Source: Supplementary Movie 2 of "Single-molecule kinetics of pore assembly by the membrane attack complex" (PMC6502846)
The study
The authors use rapid atomic force microscopy (AFM) to follow how purified human complement proteins (C5b6, C7, C8, C9) build the membrane attack complex (MAC), a membrane pore, on model bacterial membranes. No cells are present.

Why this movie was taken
Most rapid imaging was done at 30 °C; this recording was made at the physiological 37 °C for comparison. It is a single-panel AFM view of a supported lipid bilayer (SLB) of E. coli lipid extract on mica, in buffer. Proteins were injected onto the bilayer during imaging; on-screen labels show which have been added so far. There is no fluorescent marker: colour reports height (dark low, bright high). The probe can pick up debris, which lowers image quality. The printed clock runs from 00:00:00 (bilayer alone) to 01:19:46 over 34 frames; the exact frame interval is not stated. The scale bar is unlabelled; the related supplementary figure gives 400 nm and a 30 nm height scale, probably the same here.

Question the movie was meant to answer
What changes on the membrane surface, if anything, after each protein is added at 37 °C, when, and how quickly?

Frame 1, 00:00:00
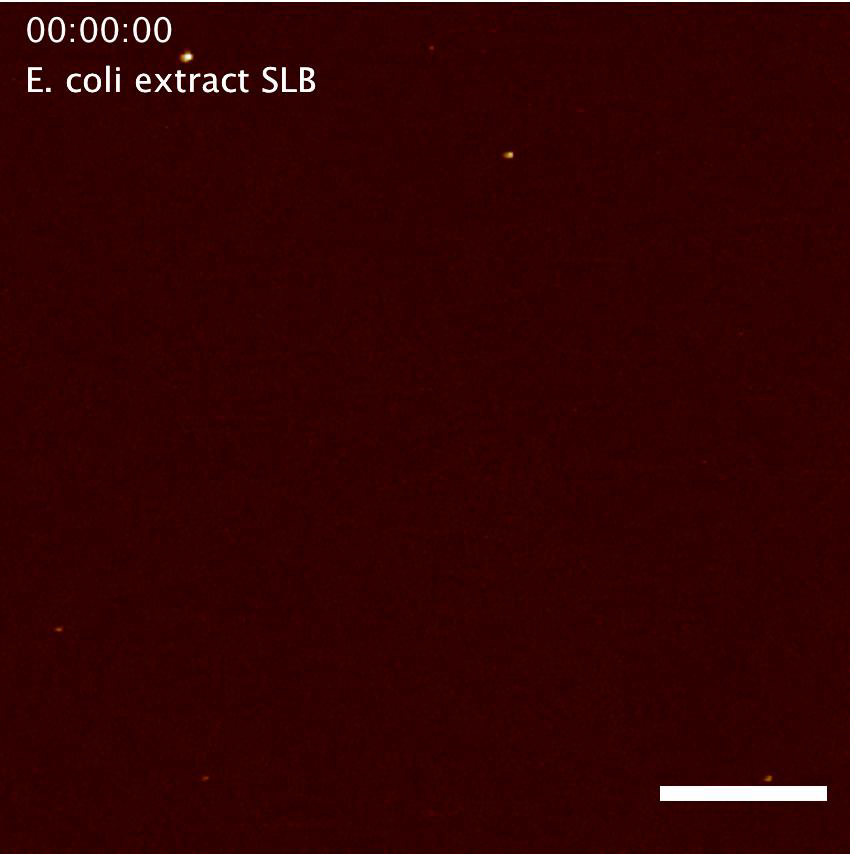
The bilayer here stands in for the membrane of a bacterium under complement attack: E. coli lipids (mainly phosphatidylethanolamine, with anionic phosphatidylglycerol and cardiolipin) spread on mica, with no cell, protein receptor or lipopolysaccharide coat to complicate binding. In serum, cleavage of C5 yields C5b, which C6 captures as soluble C5b6. C7 binding makes the complex lipophilic and anchors it to the membrane, and C8 puts the first β-hairpins through the bilayer. C9 then adds one molecule at a time, each unfurling its helices into hairpins, until about 18 copies complete a ring with a pore roughly 10 nm wide. The experiment will add these purified proteins at 37 °C and ask which of them leaves lasting structures on the membrane, and how fast.

For now the membrane is at rest, with no protein labelled as added. The lipids form a continuous sheet, uniformly low, with no holes, raised domains or rings visible even in the close-up. The few isolated tall spots predate any complement protein, so they cannot be pores; they are probably unruptured lipid vesicles or adsorbed debris. This clean surface is the baseline: numerous new protrusions appearing after an injection could reasonably be attributed to complement assembly.

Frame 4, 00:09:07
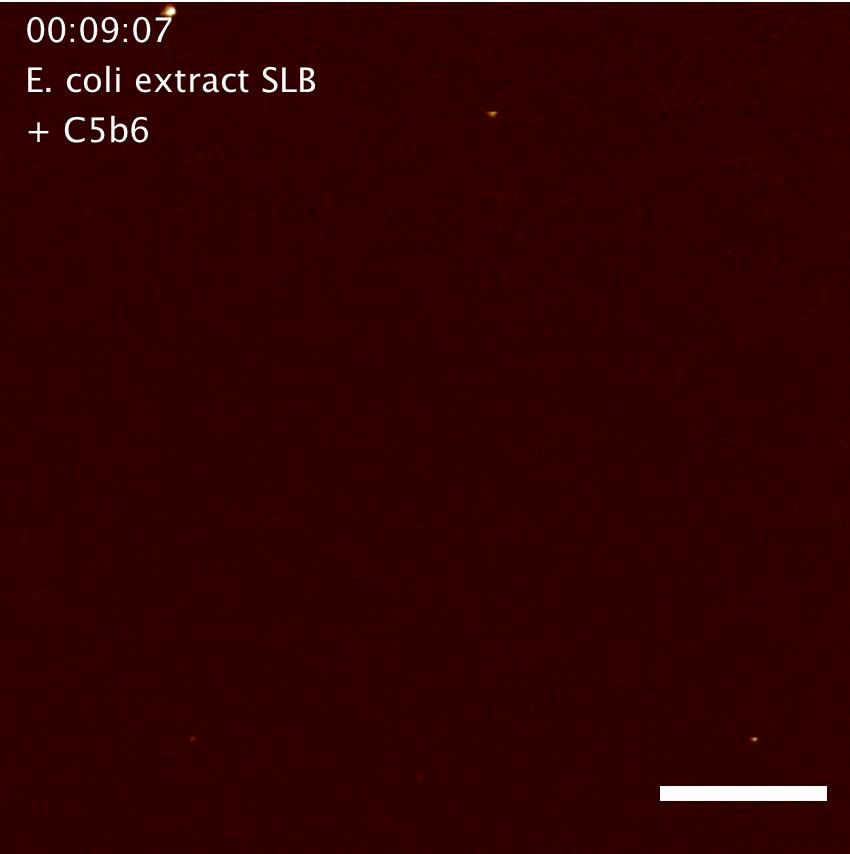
C5b6 has now been added above the membrane but has built nothing lasting that the probe can detect. It is first labelled at 00:06:33, and by 00:09:07 the lipid sheet is still flat and continuous, with no new protrusions, rings or holes. The remaining tall spots are the same ones seen before injection, moving together with sample drift, so they are not complement. One has gone, probably loosely held debris.

This fits C5b6 being a soluble, hydrophilic complex that, in other work, becomes lipophilic only once C7 binds and exposes its membrane-binding domain (PMC7351214). The flat surface does not mean C5b6 is absent. Molecules may be in solution, or touching anionic lipids weakly and reversibly, and single complexes hopping or diffusing faster than the scan would leave no stable height. At 37 °C, a few minutes of C5b6 alone therefore neither assembles visible structures nor visibly damages the bilayer.

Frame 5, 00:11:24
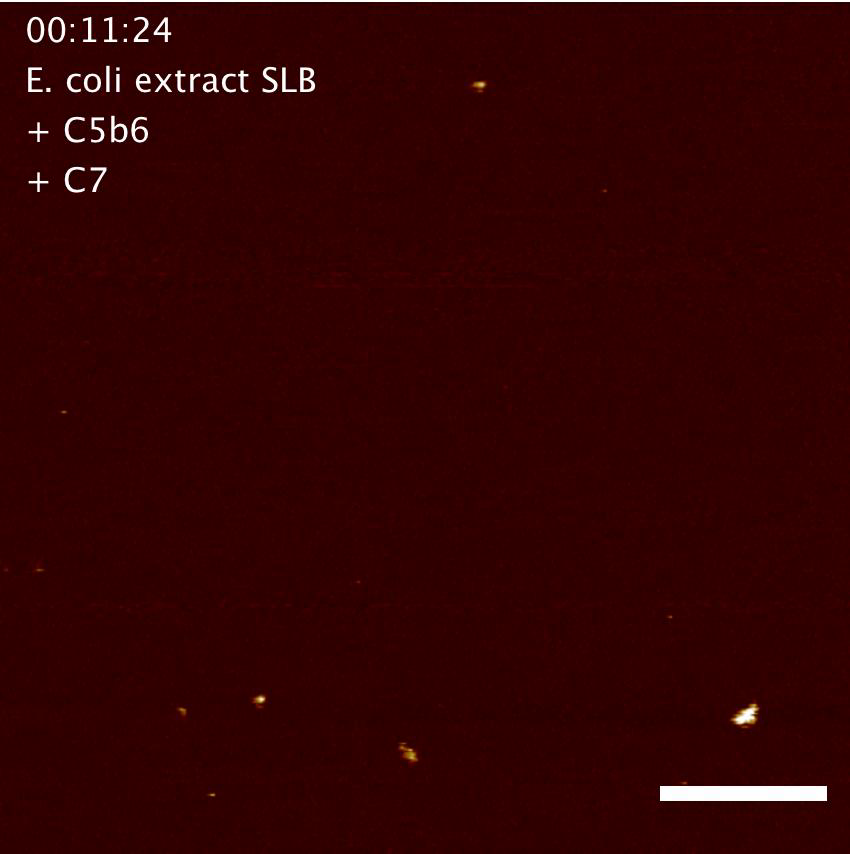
C7 has now been added, and within 2 min 17 s a little material has collected on the membrane, though none of it looks like a pore. After allowing for drift, the largest patch sits where a small spot already stood, and two fainter earlier spots have also become more prominent. A few small new specks have appeared as well, while most of the lipid sheet remains flat and intact.

C7 binding to C5b6 exposes a lipid-binding surface, so C5b-7 probably anchors in the bilayer. In other work, C5b-7 that forms in solution with no membrane at hand clumps with itself (PMC7351214), so such aggregates settling on the bilayer, or onto vesicles and debris already there, could produce these patches. The two irregular patches, roughly 45–60 nm across if the bar is 400 nm, are too large for single complexes and show no ring. Debris brought in with the injection is an equally plausible source; a tip change alone would not enlarge the spots so unequally. Dispersed C5b-7 could still be diffusing unseen, so the flat areas do not rule out widespread binding.

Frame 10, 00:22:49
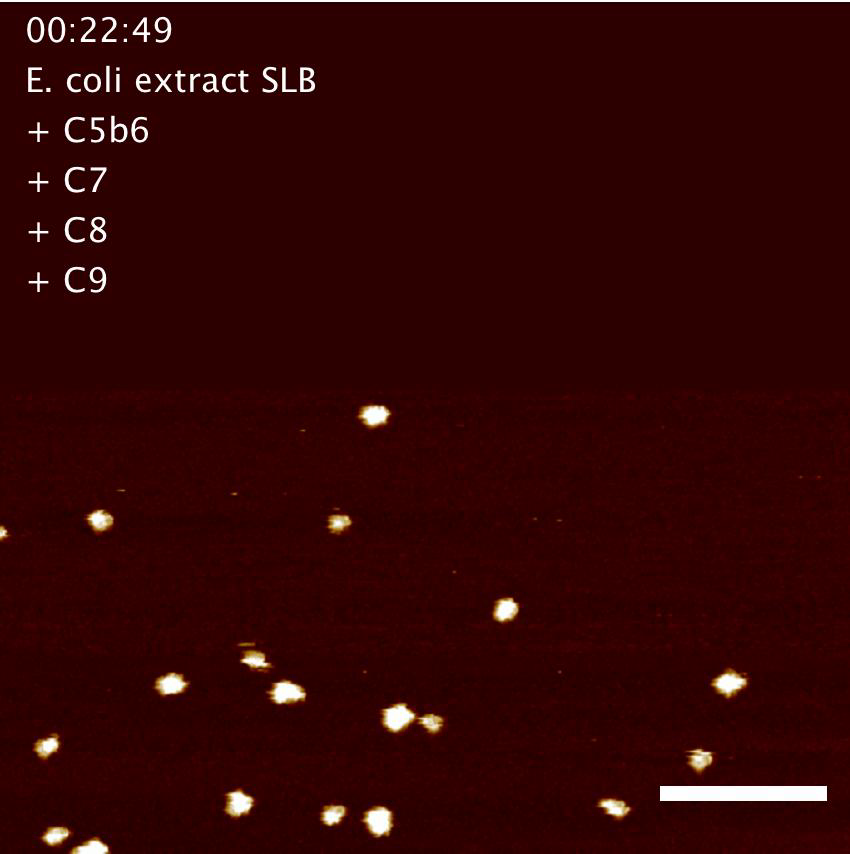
The sparse C5b-7 deposits grow and multiply around the time C8 arrives, and C9 then adds more. With C7 alone (00:13:41), patches only waxed and waned. In the scan first labelled C8 (00:15:57), disturbed partway down, probably by the injection, most growth lies in the region scanned after the disturbance, where several patches enlarge severalfold. By 00:18:15 tall clusters stand in the upper region too. C8 binding to C5b-7 probably locks complexes in place, though delivered aggregates or continuing C5b-7 accumulation remain possible. Such clusters are not a required step: in the companion 30 °C recording the bilayer stays almost bare until C9.

By 00:20:32 several faint, streaked sites have vanished or shifted while a thin streak near the centre has become a large, broken cluster, as expected of C5b-8 still moving and gathering.

C9 is labelled at 00:22:49. In the lower half, the only part recorded, faint sites become prominent and new ones appear within about two minutes. Most clusters span roughly 45–80 nm, too broad and uneven to call rings, so pore completion is not yet shown. The bilayer between them remains flat.

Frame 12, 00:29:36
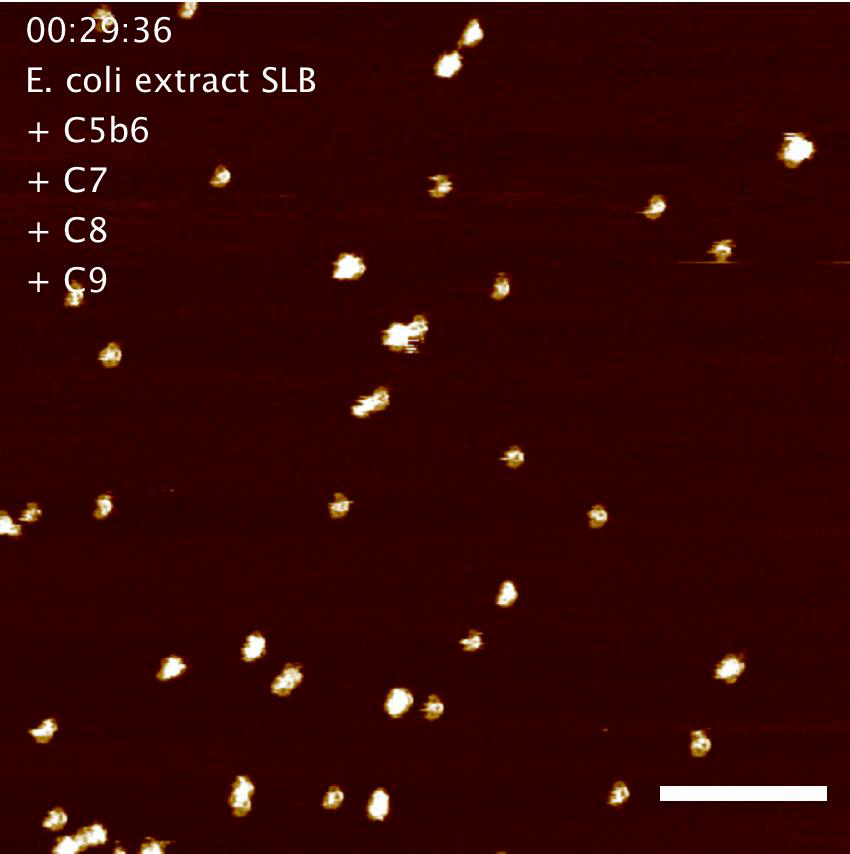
C9 is continuing to build on the membrane, and some deposits now look like assembling MACs. In the region scanned at 00:22:49, sites have appeared on formerly bare bilayer by 00:25:02, and more by 00:29:36. Several larger clusters also gain a side lobe. Clusters in the upper region can't be dated this way, since it was not recorded at 00:22:49, but many there were absent at 00:20:32. These first minutes add sites quickly, as expected when C9 meets a membrane already carrying many waiting C5b-8 complexes.

By 00:29:36 many smaller deposits have lobed outlines, and a few show a small central dip, the first hint of rings. Most are close to 55 nm across if the bar is 400 nm and share the same tilt. Because separate pores would not line up, a doubled probe tip probably creates much of the lobing, and each may be a single MAC broadened by the probe. Sharpening of old clusters too suggests a better probe, so some rings may have closed earlier.

New sites probably mark C5b-8 too mobile or small to detect until C9 joins. Older sites stay put apart from drift, as inserted protein should, and the lipid between them remains intact.

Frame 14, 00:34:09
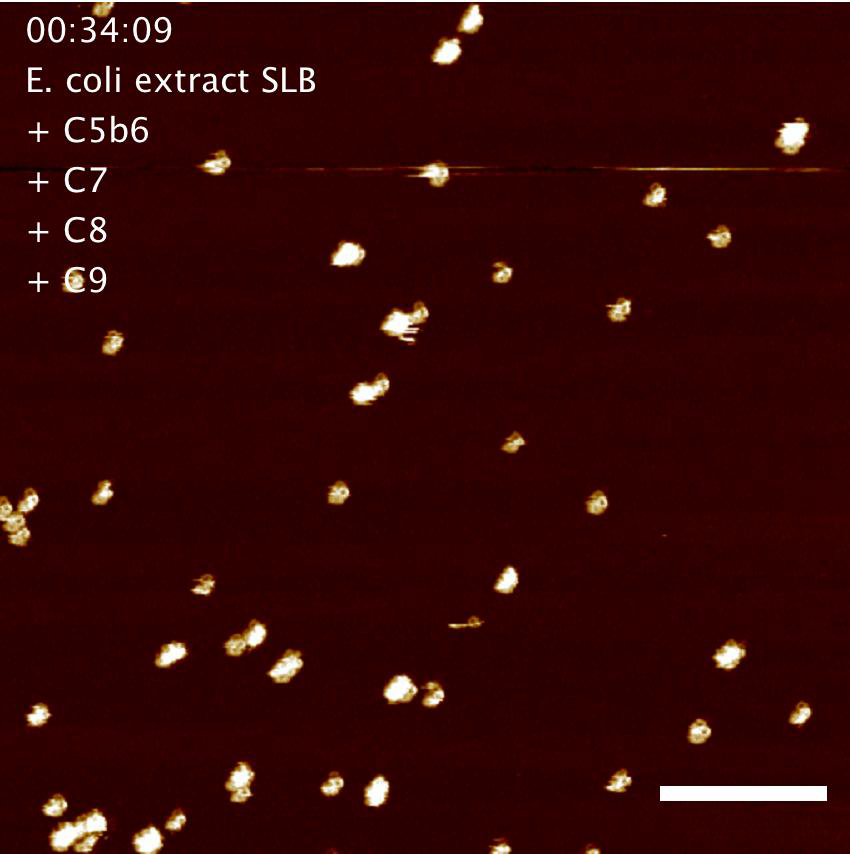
C9 is still starting new assemblies more than ten minutes after it was first labelled. On bilayer that was bare at 00:31:53, two isolated lobed deposits have appeared by 00:34:09, and a third, ring-like with a central dip, has formed right against an older deposit left of the lower central clusters. A fourth site near the right edge went from a faint speck to full height over the same scan. Neighbouring pores therefore start at different times, but each becomes prominent within about 2 min. A slow start suits C9, whose first membrane-spanning segment blocks self-assembly until C5b-8 binding releases it and each added C9 opens the way for the next (PMC6093860).

Rings are now clearer. The group at the left edge gained material by 00:31:53 and now shows about four units with central dips, probably MACs that formed side by side. Many small deposits elsewhere share a similar lobed outline, as a doubled probe tip would give.

Most older sites persist. One deposit is reduced to a thin trace, perhaps displaced by the probe or poorly tracked. The lipid between sites remains intact.

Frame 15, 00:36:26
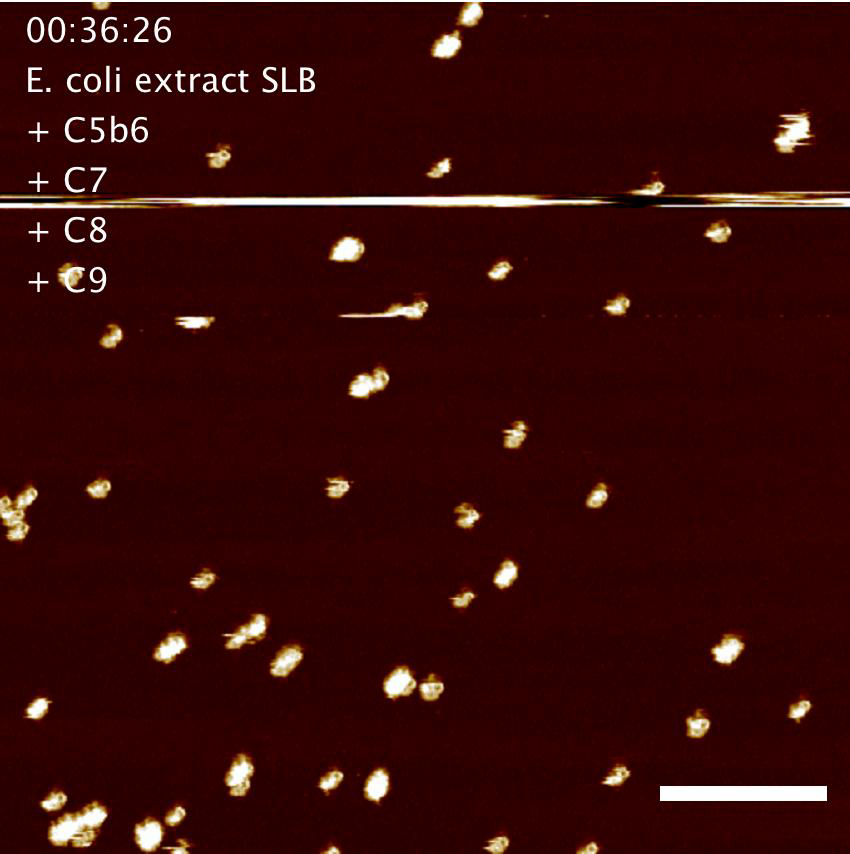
C9 is still starting assemblies, but this scan also shows which material is firmly anchored. On bilayer that was bare at 00:34:09, below the centre of the field, a lobed deposit with a central dip has appeared within 2 min 17 s. It is probably another MAC that started late and grew quickly.

One tall cluster has lost most of its bulk, while its side lobe, with a ring-like dip, stays put. A streak leads from the cluster, and a new ragged deposit begins at almost the same scan line about 0.5 µm away, if the bar is 400 nm. The probe probably swept the bulk there, so this deposit should not be counted as assembly. The bulk is therefore probably loosely held aggregate or debris, whereas the ring behaves like membrane-inserted protein. My earlier statement that older sites stay put was too general.

The deposit reduced to a thin trace is lobed again, slightly displaced, so it was probably mobile rather than lost. The surrounding lipid stays flat.

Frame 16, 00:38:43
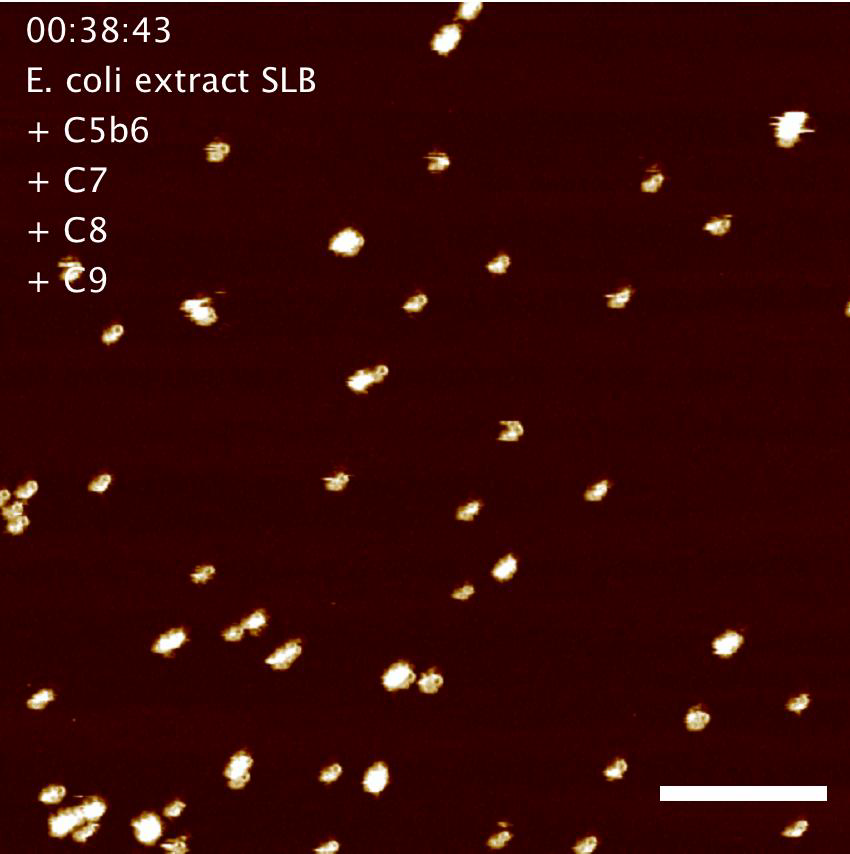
C9 assembly has slowed to isolated late starts, while most existing structures hold their places. Only one lobed deposit has clearly appeared on bilayer that was bare at 00:36:26, near the lower right corner. It reached prominent height within one scan, like the earlier late starters. Few starts this long after C9 was labelled probably mean that few unused C5b-8 sites remain.

Several inserted pores are now better resolved. The ring beside a tall central cluster has a distinct central hole, and the ring stripped of its loose bulk remains. The relocated bulk now shows its upper half, as expected if it landed partway through the previous scan, which supports sweeping by the probe.

Many small deposits share one pattern, a ring with a solid lobe on the same side. That repeated orientation points strongly to a doubled probe tip, so many are probably single MACs rather than pairs; the shared sharpening likewise need not mean ring closure. The lipid between them remains flat.

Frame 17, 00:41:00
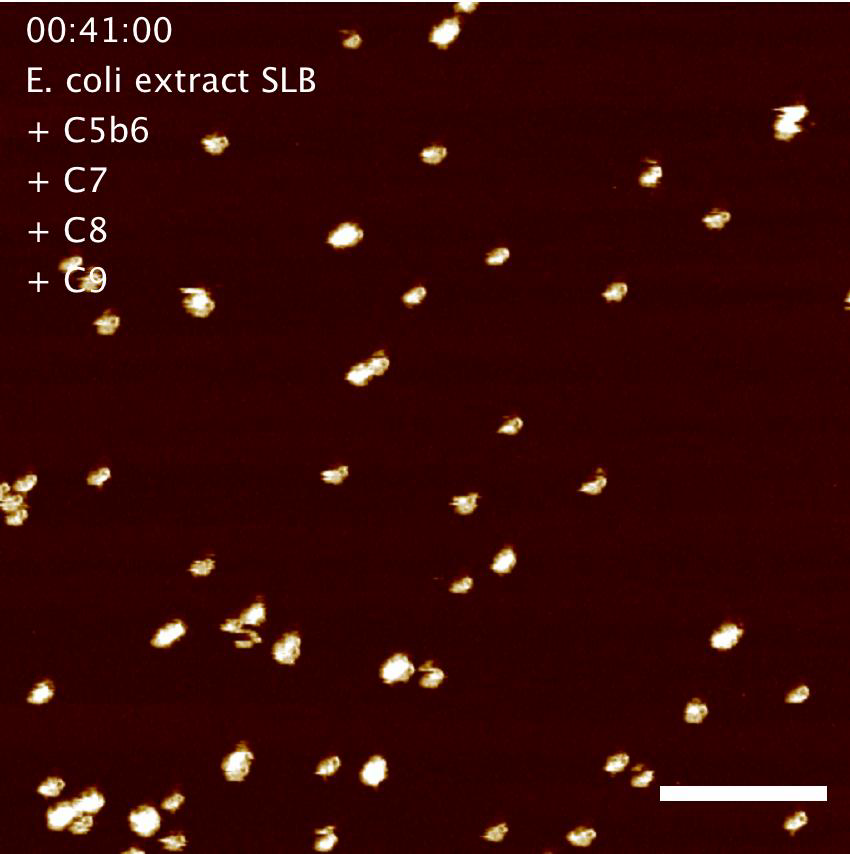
C9 is still starting new assemblies more than 18 minutes after it was labelled, so my view that only isolated late starts remained was premature. Two lobed deposits have appeared on bilayer that was bare at 00:38:43, one near the top edge and one beside an older MAC just left of the scale bar. A third may be partly hidden by the C9 label. Their near-full height within one scan again fits a slow start followed by rapid C9 addition, so some competent C5b-8 sites probably remained.

Below an existing pair, a broken, curved deposit has appeared. Its missing scan lines suggest a mobile or incomplete assembly, although fragments displaced by the probe are also possible. The cluster beside it has broadened into a rounder, lobed shape, either by adding a MAC or by rearranging.

Most older sites stay in place relative to one another, as inserted pores should. The ring beside the central cluster is less distinct, but coarser tip contrast or motion explains this more readily than pore filling. The surrounding lipid remains flat.

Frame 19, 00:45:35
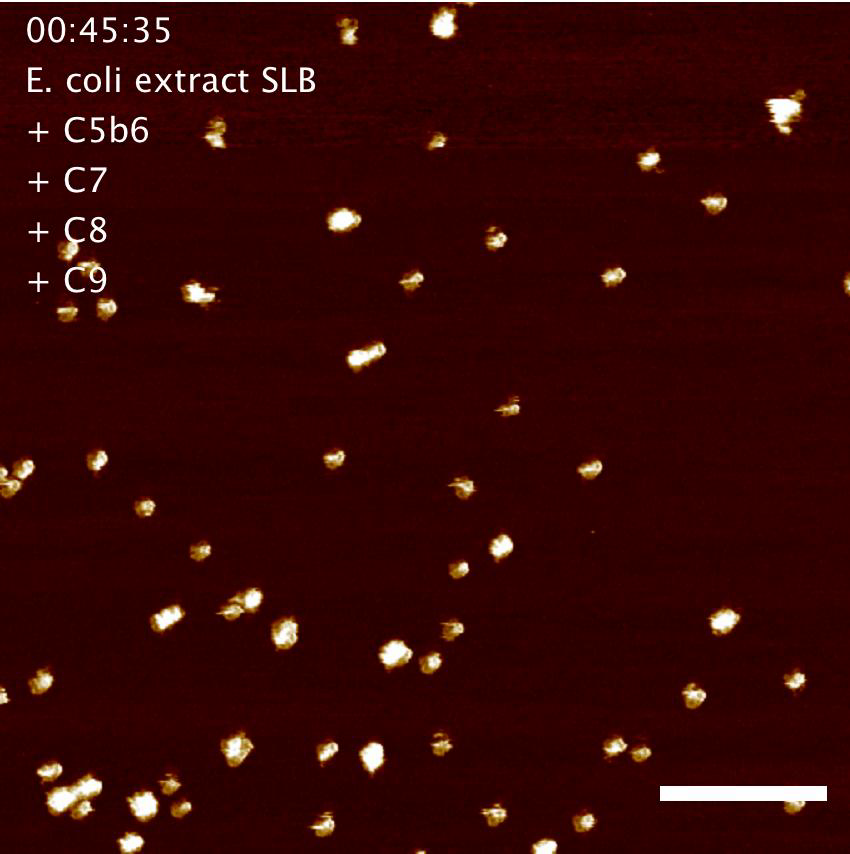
C9 keeps starting assemblies nearly 23 minutes after it was labelled, so competent C5b-8 sites are still not exhausted. By 00:43:16 one had appeared below the C9 label and another just above the small pore beside the lower central cluster. A third rose between 00:43:16 and 00:45:35, right of a tall deposit near the bottom, again becoming prominent within one scan.

One apparent start may instead be relocation. The lowest unit of the left-edge group disappeared as a new small deposit turned up about 0.3 µm away, at the scan line where a disturbance began. The probe probably dragged it, so not every unit in that group was firmly held. Below the older pair, the broken deposit has consolidated or partly gone, consistent with mobility.

After the disturbance, the paired lobes reoriented together, and many sites now look compact. This confirms that the probe shape created much of the doubling; most small deposits are probably single MACs. The bilayer remains intact.

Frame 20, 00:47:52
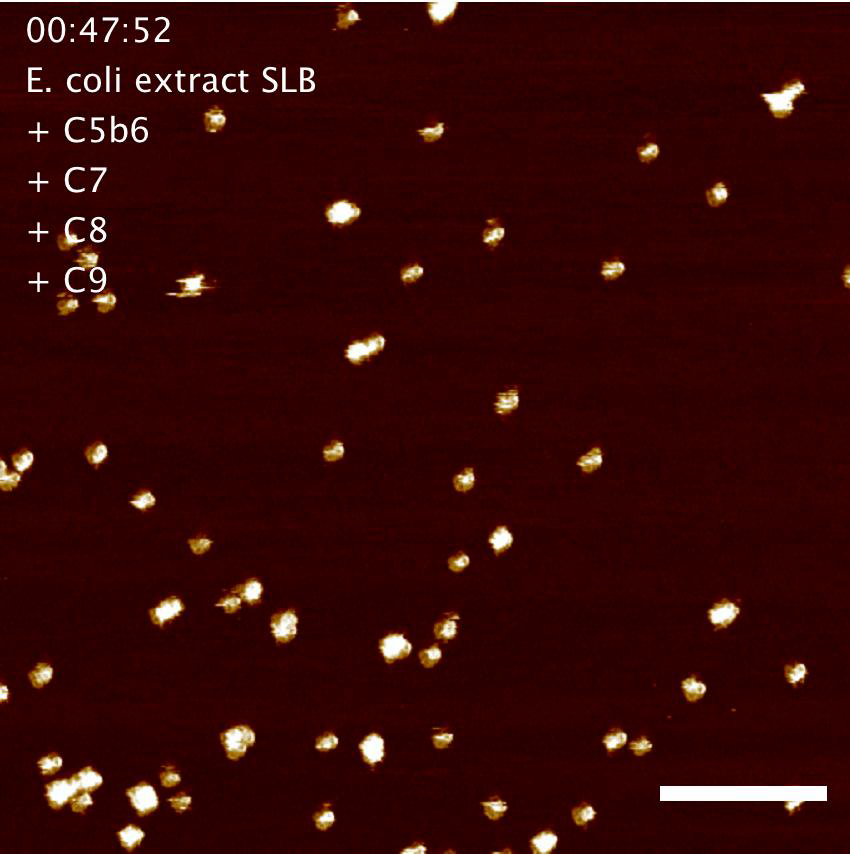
C9 assembly appears to have paused during this scan: no new deposit has risen on previously bare bilayer. Partial deposits at the lower edge can be explained by sample drift. One scan without a start is too short to show that C5b-8 sites or free C9 are exhausted, because starts are infrequent and irregular.

Existing assemblies mostly keep their size and relative positions, consistent with MACs that stay inserted once C9 has been added. The streaky deposit right of centre now has a fuller outline, and the broad cluster in the lower left resolves into about three lobes with central dips, probably neighbouring MACs. Steadier tip tracking could explain both, so neither proves further C9 addition.

The cluster right of the C9 label has become thinner and streaked, suggesting loosely held material, and the pore above the small pore by the lower central cluster sits roughly 20 nm closer to it, hinting at limited mobility. The lipid between sites remains flat.

